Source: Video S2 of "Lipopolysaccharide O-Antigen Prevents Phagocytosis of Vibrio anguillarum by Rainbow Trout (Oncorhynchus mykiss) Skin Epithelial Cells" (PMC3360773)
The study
The authors isolate motile epithelial cells (keratocytes) from scales of rainbow trout, add wild-type or mutant V. anguillarum, and use live-cell and confocal microscopy to study how the cells and bacteria interact.

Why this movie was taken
It comes from a live-cell screen of a mini-Tn5 transposon mutant library. The strain is KM97, with the transposon in wzm, the first gene of a putative three-gene operon linked to lipopolysaccharide O-antigen transport. Bacteria were added at 10^5 per ml to cells on poly-L-lysine-coated glass, which makes the motile bacteria stick. Single greyscale panel, apparently transmitted light, with no fluorescent marker described; inverted microscope, 60x oil objective. The paper describes these cells as having a canoe-shaped lamellipodium at the leading edge, extending around most of a cell body at the back. Methods give 20 min recordings at 30 frames per second; the real time covered by this clip and its playback speed are not stated. No clock or scale bar.

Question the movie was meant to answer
What happens to the KM97 bacteria and to a migrating skin epithelial cell when they come into contact?

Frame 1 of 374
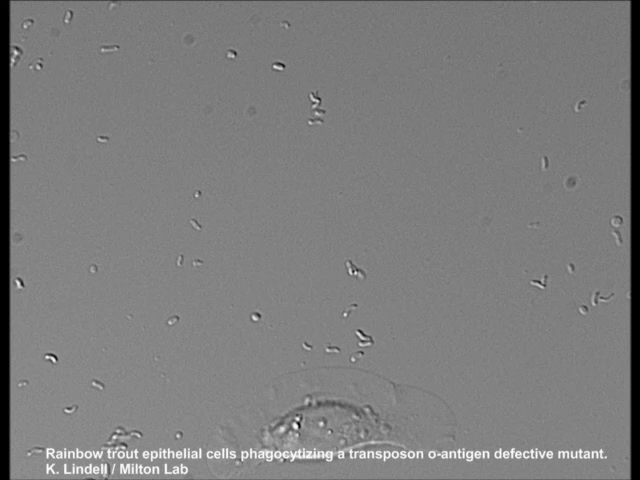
A trout keratocyte is poised to crawl into a field of *V. anguillarum* KM97. It is already polarised, with a thin, smooth-edged lamellipodium fanned out toward the bacteria and a thick, granular cell body behind. In fish keratocytes generally, actin polymerises at the front while adhesions and myosin contraction bring up the rear, giving fast, steady gliding; in skin this helps close wounds. A single frame cannot show the movement, but the cell's shape predicts its direction.

The bacteria are short, often curved rods, scattered singly and in small groups. Poly-L-lysine probably holds many of them to the glass, so the cell would have to come to them. Several lie just ahead of the leading edge, which should make first contact.

KM97 carries its transposon in *wzm*, linked to O-antigen transport, so its surface probably lacks normal long-chain LPS. The experiment asks whether such bacteria are pushed aside, ridden over, bound or engulfed, and whether the cell keeps migrating. The caption names phagocytosis, but no uptake is visible yet. Refractile bodies within or over the cell body could be the cell's own vesicles or bacteria met earlier; this image cannot separate them, so they matter as a baseline for later counts.

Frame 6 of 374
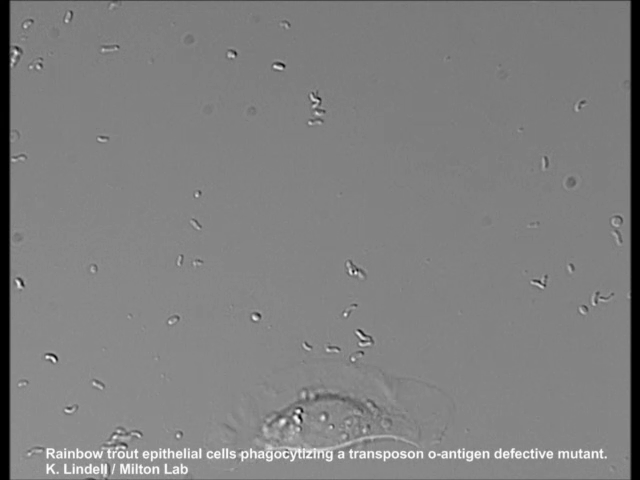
The keratocyte is now visibly migrating, which confirms the direction its shape predicted. The lamellipodium has advanced to within less than a bacterial length of the nearest KM97 rod, perhaps already touching it, and the cell body and concave rear margin have moved up behind it. Front and rear advance together with little change in shape, as expected if actin assembly at the front is balanced by adhesion release and myosin-driven retraction at the back, though neither is visible here.

The nearby bacteria keep their positions and orientations, so they are probably held by poly-L-lysine. The cell is closing the gap, with no sign that the rods are swimming to it or being drawn in from a distance.

The refractile bodies travel with the cell body, so they are inside it or attached to it rather than stuck to the glass beneath. That still does not separate vesicles from bacteria taken up earlier. No uptake is visible yet.

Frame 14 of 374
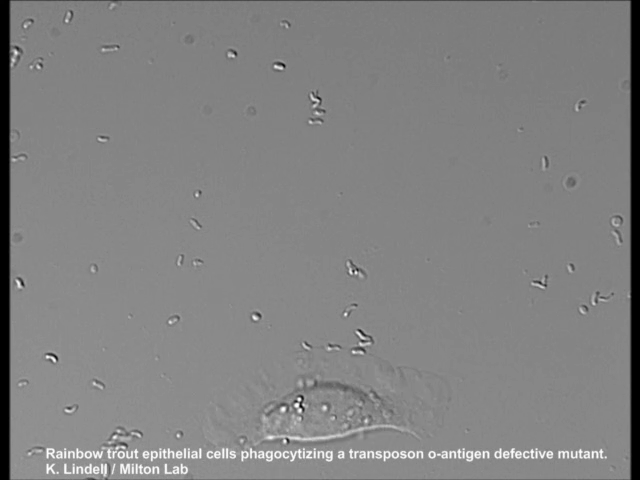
The keratocyte makes its first clear contact with KM97, and its leading edge physically moves a bacterium. As the lamellipodium reaches the nearest rod, that rod swings from oblique to nearly parallel with the edge and shifts slightly forward, toward the pair ahead of it. Its neighbours barely move, so local pushing by the advancing membrane, probably driven by actin polymerisation, explains this better than drift or swimming. The rod was therefore only loosely held to the glass, or held at one point around which it could pivot. Whether the membrane has also bound it cannot be told yet.

The two rods farther along the front are now at the margin too. Contact does not stall the cell: its body and rear keep pace. No cup or membrane fold is visible around any rod, so this is contact, not demonstrated uptake.

Two small refractile bodies come clear at the rear margin and beside its outer corner as the cell moves off the caption text, which had covered this part. They may have been there all along, as bacteria met earlier or cell debris.

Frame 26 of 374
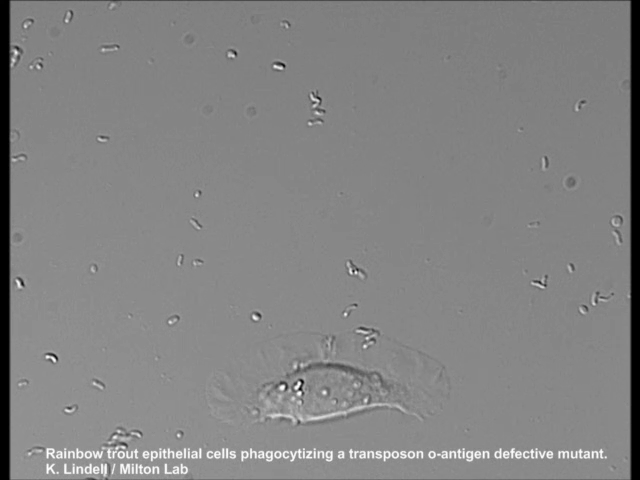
The keratocyte has gone from nudging KM97 to taking hold of it. As the lamellipodium advances past the first two rods, they lose contrast and swing from parallel to perpendicular to the edge. The middle rod stays upright just inside the margin, flanked by thin streaks that are probably membrane folds drawn up beside it. The outer rod jumps rearward by about its own length, comes forward again, moves sideways toward the middle rod as a bright spot between edge and body, and then fades from view. Rods still fixed to the glass would simply be overrun, so these have probably been freed and bound to the membrane, with forces from the actin beneath turning and moving them.

The third rod has also turned and lies inside the margin, and the pair it was pushed against is now swinging with it, so those three move as a group. Migration continues, with body and rear keeping pace.

The lower contrast fits rods covered by or enclosed in membrane, but a focus change or rods under the cell could look similar, so internalisation is likely rather than shown. The small body at the rear has travelled with the margin, so it is attached to the cell, not left on the glass.

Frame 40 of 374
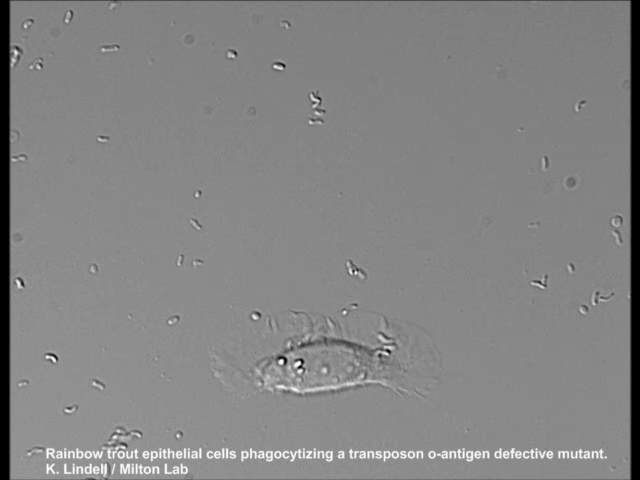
The keratocyte now carries captured KM97 from its leading edge to the cell body at two places. The third rod and its two companions creep forward with the margin, then swing abruptly in one step, shift sideways and move rearward over the glass by about one rod length, while the body comes up to meet them; they end as a tight stack at its side. Being overrun would leave them in place, so they are probably bound to or enclosed by membrane coupled to rearward-flowing actin, or pulled by myosin near the body. A membrane ridge stretches from the stack toward the edge. The rods keep strong contrast, and no closed vacuole is visible, so uptake remains unproven.

The first two contacts go the same way with more membrane around them. Tall folds rise on both sides of the middle rod, and a bright body, probably the outer rod, reappears just ahead of the cell body. The body's front margin then reaches both, and neither can be told from it afterwards. This is the more phagocytosis-like of the two captures.

The lamellipodium has become ridged and its front scalloped, so not every fold need contain a bacterium. Migration continues with this cargo. The front has just reached another rod and a round body, neither clearly displaced yet.

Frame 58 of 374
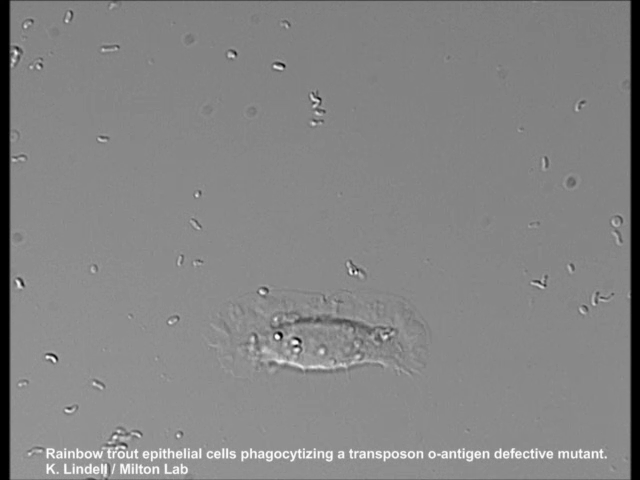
The keratocyte now carries its captured KM97 as part of the cell body. The stacked rods stop moving rearward and travel forward with the body, drawing into a compact cluster in which individual rods are hard to resolve. The switch suggests they have left the lamellipodium's rearward-flowing actin and been handed to the body, perhaps packed into one or more vacuoles. Tight surface clumping could look the same, so enclosure remains likely rather than shown.

The front treats its two newest contacts differently. The rod turns parallel to the edge, rides it briefly at full contrast, then vanishes in a single step. It could have been covered or taken in, but equally knocked off the glass and lost from focus; I cannot trace it afterwards. The round body is pushed ahead at the margin, so contact alone does not guarantee capture.

Rounded outlines are clearer at the front of the body, near where the first two rods merged with it, but could be vesicles. The lamellipodium's ridges shift and soften, supporting transient folds. Migration continues toward the next rod cluster, still untouched.

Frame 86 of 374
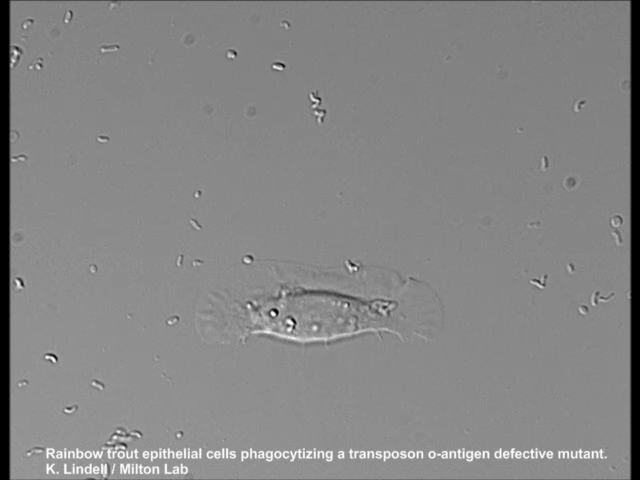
The keratocyte keeps migrating and makes contact with its next KM97 group. The lamellipodium reaches the pair of rods ahead, which held still until then and has now turned and drawn into a more compact shape at the margin. This again fits local force from the membrane, though a rod in a distant, untouched cluster also swings round, so turning alone is not proof of cell contact.

The round body is no longer pushed steadily ahead. The lamellipodium first advances past it while it stays almost put on the glass, then it jumps forward and outward to the edge and rides there. Rearward-flowing actin would carry it the other way, so it was probably weakly held and slipped free, or was caught by a later surge of membrane.

The earlier cargo still travels beside the cell body, showing stable retention but not proving enclosure. The lamellipodium spreads sideways and smooths, with a new notch near one flank, probably where neighbouring sectors protrude unevenly.

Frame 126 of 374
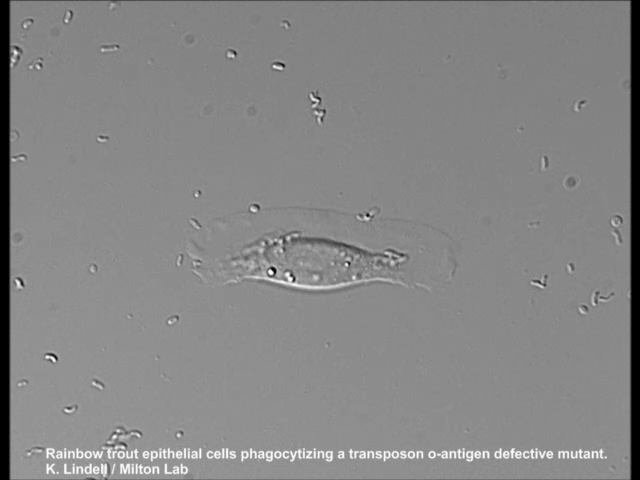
The keratocyte is now holding KM97 at its leading edge without drawing it inward. The newly contacted pair advances with the margin for the whole interval, swinging upright, then oblique, then nearly flat along the edge. The rods have therefore been freed from the glass, but turn too readily to be firmly gripped. They are probably tethered at a small patch of membrane, or simply pushed and rolled, and the round body rides the edge the same way. The earlier stack moved rearward after contact, so capture and inward transport look like separable steps.

The front has closed its notch, while one flank has spread to a new group of rods. Its edge passes at least one rod, which barely moves, then becomes ridged and folded there.

At the rear, the thin retraction fibres largely disappear, and a speck left on the glass is probably a shed membrane remnant. The older cargo flattens against the body but stays with it; enclosure remains unproven.

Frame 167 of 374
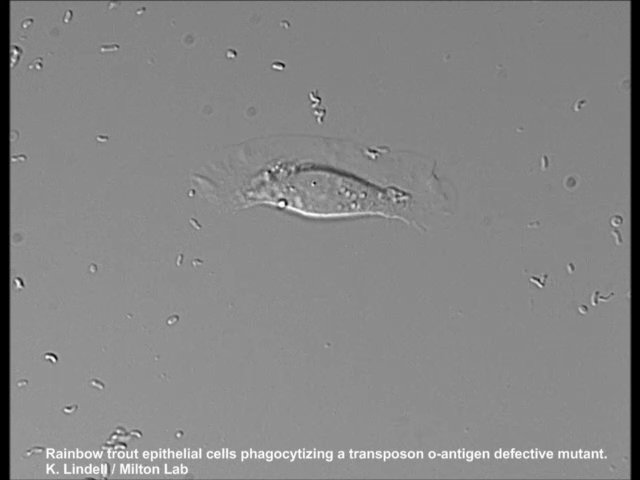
The keratocyte nearly gathers its second KM97 pair to the cell body, but the capture proves reversible. The leading edge stalls at the pair and forms a deep notch while the sectors on either side keep advancing. The rods barely move over the glass during this time, turning on the spot, and it is the cell body that catches up until it almost touches them. They then travel forward with it and finally surge back to the front in a single jump as the notch fills. Holding still fits rods caught on the glass, or tied through the membrane to actin that hardly slides over the glass; in keratocytes, actin flow relative to the surface slows as adhesion strengthens [PMC3086868]. Such easy release argues against sealed uptake of this pair.

The round body, in contrast, is overtaken and does move rearward over the glass. It vanishes on reaching the outer corner of the body, just as a new bright granule appears at the body's front. It was probably drawn in, but I cannot show that the two are the same.

The flank sweeps past several rods and leaves them in place on the glass, so contact often ends without capture, perhaps where adhesion to the glass is stronger. The first stack stays beside the body, and migration continues toward the next cluster.

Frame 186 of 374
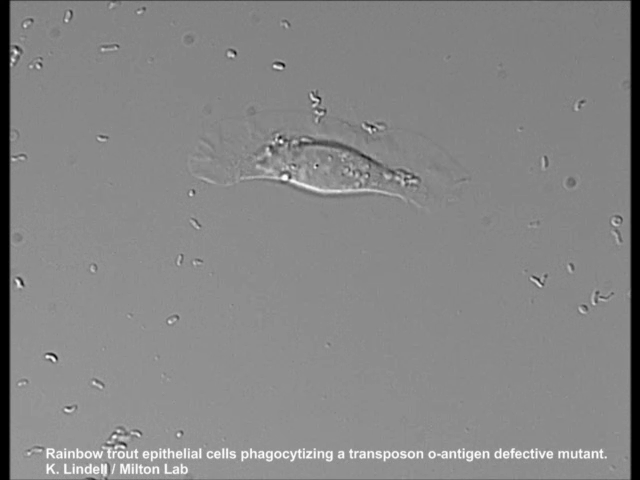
The keratocyte again pulls against its second KM97 pair and still keeps it at the edge. The pair first surges forward to the margin, then nearly stops and slips sideways while the neighbouring lamellipodium advances past it, opening a fresh notch, before moving slightly forward again. A notch returning at the same cargo suggests that the attached rods locally hinder protrusion, perhaps because the tethered membrane is coupled to the actin network beneath or the rods briefly catch on the glass. The alternation of advance and stall still favours surface attachment over sealed uptake.

The front now reaches the near end of the next cluster, which has not moved. One flank unfolds and spreads as its dark crease disappears, while the other draws its rear edge forward and leaves bacteria on the glass.

The first stack keeps pace with the body. A pale rounded outline becomes clearer beside it, possibly a vacuole, though a focus change could also reveal an existing vesicle. Cargo retention has not halted migration.

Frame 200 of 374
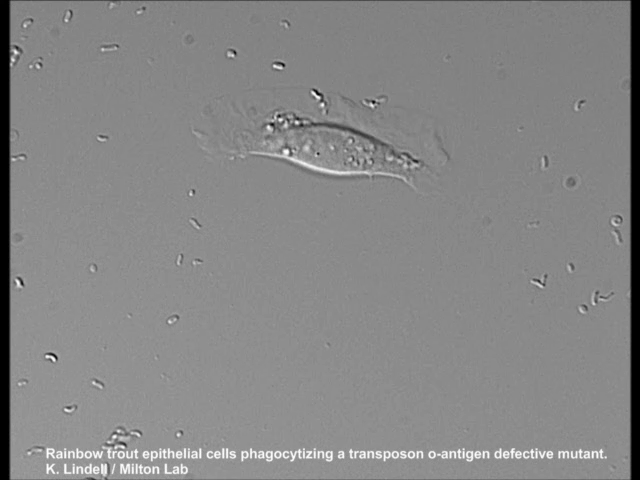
The keratocyte now engages the next KM97 cluster, which yields abruptly after resisting. The lamellipodium spreads around and partly past these rods while they hold their zigzag arrangement on the glass. Only at the end of the interval do the nearer rods swing and shift forward and sideways, drawing the group into a tighter line. Force probably built up until a weak attachment to the glass gave way. Sudden displacement shows mechanical coupling, but it could be pushing as easily as binding.

The second pair, in contrast, rides steadily forward, slightly outpacing the cell body. That fits cargo held at the protruding edge and again argues against committed inward transport.

One outer flank draws inward and develops a crease, while the other pulls up its rear edge, probably as adhesions release and membrane folds. The body keeps advancing with the older cargo beside it. Rounded bodies at the front of the body are more conspicuous, but I cannot tell vesicles from enclosed bacteria, and no new uptake is evident.

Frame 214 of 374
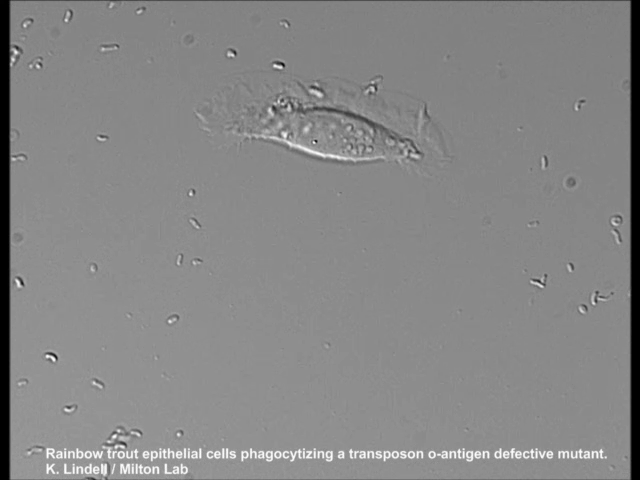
The keratocyte now gives its best sign yet of engulfing KM97, at the zigzag cluster it has just dislodged. The rods first shift slightly forward and flatten against the edge while ridges rise on both sides of them, running back toward the cell body. They then stop gaining ground as the lamellipodium closes over them and extends beyond. The cluster also changes from a chain of sharply contrasted rods to one smooth oblong body. Membrane folding around held cargo could do this, as in a phagocytic cup, but so could the rods lifting out of focus or being overridden.

The second pair behaves differently. It keeps creeping forward with the margin, then abruptly swings upright, so it is still carried at the edge and free to turn. Two groups held by the same lamellipodium at the same time thus meet different fates, which suggests that local contact decides the outcome more than the state of the whole cell.

Migration continues while one flank raises a steep crease, probably buckled lamellipodium, and short fibres appear along the rear as it peels from its adhesions. The first stack stays beside the body. The front is about to reach a further bacterium.

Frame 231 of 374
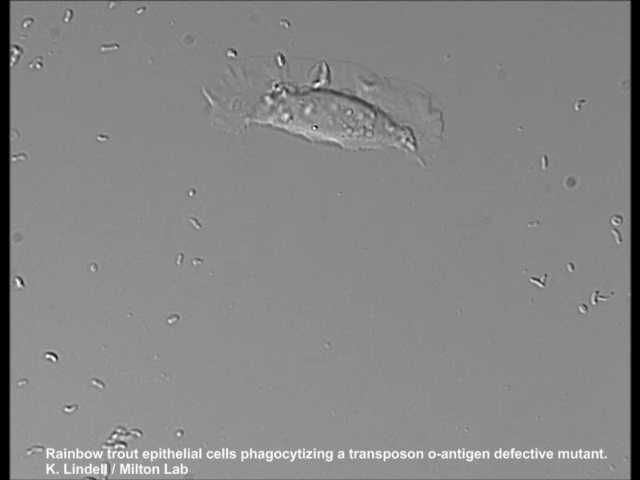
The keratocyte now raises a membrane fold around the former zigzag KM97 cluster, strengthening the case for phagocytosis. As the lamellipodium moves beyond it, the cluster shortens and tilts, and a curved outline grows beside it; this then rises into a tall, pointed ridge, leaving a compact bright body at its base against the cell body. The cargo hardly moves over the glass while the body catches up, so inward transfer here owes more to cell advance than to rearward hauling. The fold probably reflects local actin assembly in a cup or ruffle, but a collapsing lamellipodial fold could look similar, and no sealed vacuole is visible.

The second pair, carried at the margin until now, flattens, is overtaken by the edge and suddenly loses contrast. It may be covered or engulfed, or lying out of focus beneath the cell.

The front meets another rod, which swings upright. One flank's crease relaxes as its margin ruffles, while the other flank develops a new crease. Migration continues, and a retraction fibre stretches from one rear corner.

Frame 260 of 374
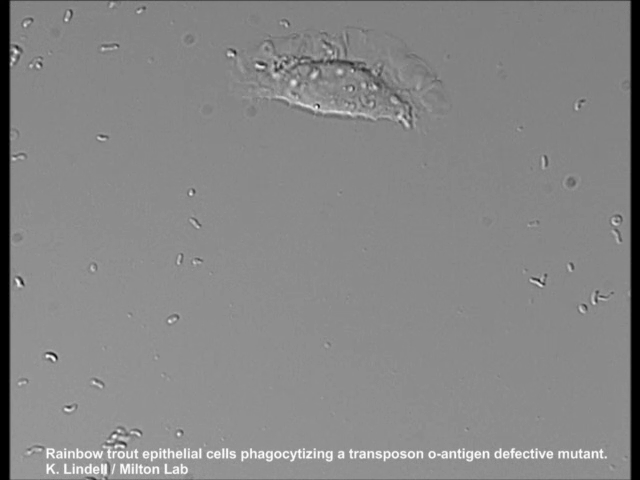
The keratocyte now draws the upright KM97 rod inward within a single interval. The rod first rides forward with the edge while curved folds rise on both sides of it, and it is then hauled rearward over the glass by about its own length to the granules at the front corner of the body. It can be followed without a break: it passes the corner, turns, and slides outward to lie just beside it as a bright rod. Delivery to the body is therefore clear, but the rod stays outside the body's outline, so firm enclosure is still unproven.

The tall ridge at the zigzag cluster splits and shifts into several thinner folds, so it was a transient ruffle rather than a lasting cup. A compact refractile body remains among them and moves forward with the cell, just ahead of the cell body, so its transfer is not complete.

The second pair, which had faded under the edge, slides rearward, meets the body's far shoulder and regains contrast there. It then travels forward on the margin, so this pair has now been delivered to the body too.

The rear fibre retracts and the far flank ruffles, yet migration continues. A bacterium beside the near flank remains unmoved.

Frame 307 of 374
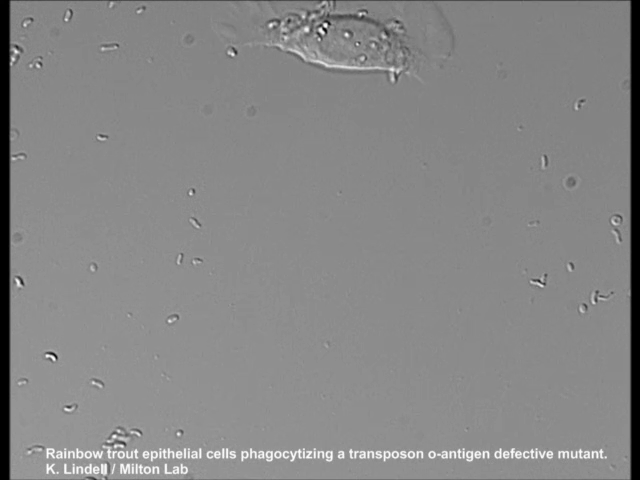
The keratocyte is now gathering its cargo against a compacting cell body. The bright rod outside the front corner travels with the cell, moves closer to the body and looks rounder, so it is firmly retained, though tilting could also round it. The second pair rides on the far shoulder, and the compact remnant of the zigzag cluster stays under a shifting hood of folds just ahead of the body. The front also meets one more rod and pushes it ahead until both leave the view, so not every contact turns into inward transport.

Within the body, one pale vesicle brightens and resolves into a tight group of sharply contrasted granules. These could be KM97 packed into vacuoles, but the cell held a similar group before any contact, and the body of a migrating keratocyte can roll [PMC12582641], so existing granules turning into focus explain it at least as well.

The small body at the rear margin loses contrast early and leaves nothing on the glass, so it was probably drawn in or shifted out of focus. The serrated rear becomes smooth, leaving a stubby tail at the far corner, probably where one last adhesion resists myosin-driven retraction. The far flank's crease sharpens, then relaxes. The bacterium beside the near flank still has not moved, so proximity alone does not bring capture. Migration continues, but the leading edge has left the view.

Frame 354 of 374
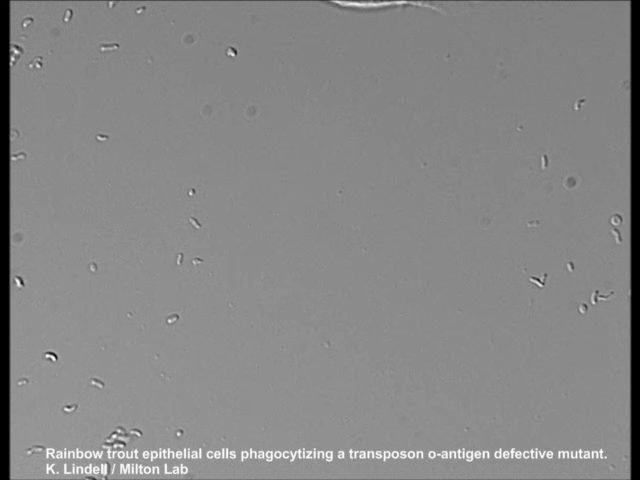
The keratocyte glides out of view with its cargo, still migrating after repeated contacts with KM97. Its rear advances fairly steadily, and the stubby tail at the far corner shortens and is drawn in, while a thin fibre keeps trailing from that corner. This fits release of the last strong adhesion as myosin contraction pulls up the rear.

The tight granule group keeps its place in the body until the frame edge hides it, so it is stably carried. It could be packed KM97 or the cell's own vesicles, of which it had a similar group before contact.

The cell leaves no captured rods along its central track, only tiny specks, while bacteria to either side, including the one beside its path, stay put. The stack, the second pair, the zigzag cluster and the hauled rod were all seen leaving with the cell, so it probably carried off most of the rods it dislodged rather than dropping them. One rod lost abruptly at the edge early on cannot be accounted for, and one was pushed ahead out of view.

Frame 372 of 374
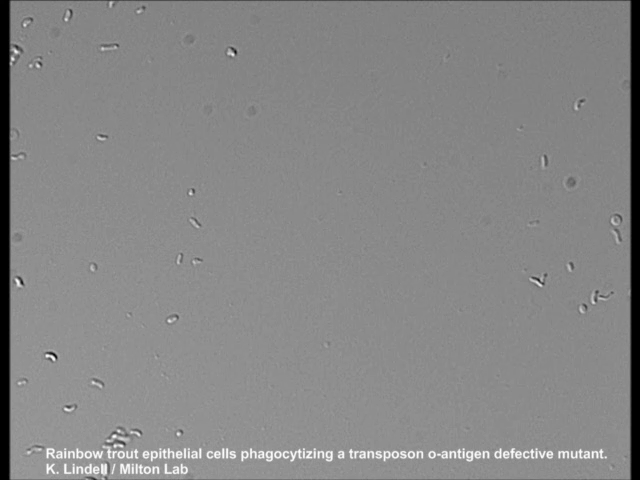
The keratocyte completes its exit, migrating to the end of the record. The rear margin slips out of view first and the thin fibre at its far corner follows shortly after, with no visible strand left behind. The fibre was therefore drawn along or released from the glass rather than left as a long remnant, which fits continued rear retraction despite the bacterial load.

The KM97 left on either side keep their positions and orientations, so poly-L-lysine still probably holds them and fluid flow is unlikely to have cleared the path between them. No recognisable rod reappears along the central track where the cell met its clusters, only tiny stationary specks. The rods its flank passed over show that capture was selective or depended on how firmly each was attached.

A cleared track is weak evidence by itself. In the paper's wild-type recording, rods also turn at the leading edge, ride it and vanish, but I saw no tall folds around those contacts and no rod followed from the edge back to the body. The inward transport and folding seen here therefore carry the case for phagocytosis. Sealed vacuoles and bacterial killing are not settled by this movie, and one cell per strain cannot establish the role of O-antigen loss.

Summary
The trout keratocyte is a self-propelled crawling cell that clears KM97 from the glass as it migrates. Its lamellipodium probably advances by actin assembly while adhesion release and contraction bring up the rear, but only the resulting movement and shape are visible. It reaches the first rods by about frame 14 and turns them at its edge. By frame 40 folds have risen around the first two, which merge with the front of the body, and a stack of three has moved back to its side, where it stays. A second pair is met by frame 86 and rides the margin. The body catches up with it, but it is thrown forward to the edge again by frame 167. It fades under the edge by frame 231 and is delivered to the far shoulder of the body by frame 260. A zigzag cluster breaks free around frame 200, is overgrown by frame 214, and lies at the base of a tall transient fold by frame 231. Another rod is hauled inward by frame 260, while a later one is only pushed ahead. Migration persists throughout. By frame 372 the central track is cleared of recognisable rods, while bacteria to the sides remain.

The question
The movie answers partly. On contact, KM97 rods are turned, freed from the glass, held at the leading edge and often moved to the cell body (frames 14–58, 231–260), while the keratocyte keeps migrating. Several rods under or beside one flank are left behind, so contact does not guarantee capture. Membrane folds around cargo (frames 26–40, 200–260) fit phagocytosis, as the caption states, but no sealed vacuole is resolved, and surface carriage could look similar. Sharp granules in the body are not proof, because the cell had a similar group before contact. In the paper's wild-type recording, rods also turn and vanish at the edge, but without tall folds or visible transport to the body. That contrast agrees with O-antigen protecting the bacteria, though it rests on one cell per strain here. Killing is not tested.

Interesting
1. Binding and inward transport seem separable: the first stack moves to the body promptly, whereas the second pair rides the edge, nearly reaches the body, returns to the edge and is delivered only much later. Commitment may require enough membrane contacts or coupling to actin flow. The reversal is clear; the mechanism is a guess. Test with labelled actin and membrane, plus antibody staining of external bacteria.

2. The front removes rods, but one flank passes over several and leaves them nearly in place. Capture may depend on lamellipodial region or on how firmly each rod sticks. The difference is clear in this one cell; its cause is uncertain. Test by varying poly-L-lysine and scoring many contacts by region.

3. The leading edge notches repeatedly at the second pair (by frames 149 and 186) while neighbouring sectors advance, yet whole-cell migration continues. During the first notch the rods hold nearly still on the glass. Bound cargo may locally restrain protrusion. I am moderately confident of the association, less of the cause. Test with coated and inert beads held in an optical trap while tracking the edge and actin flow.

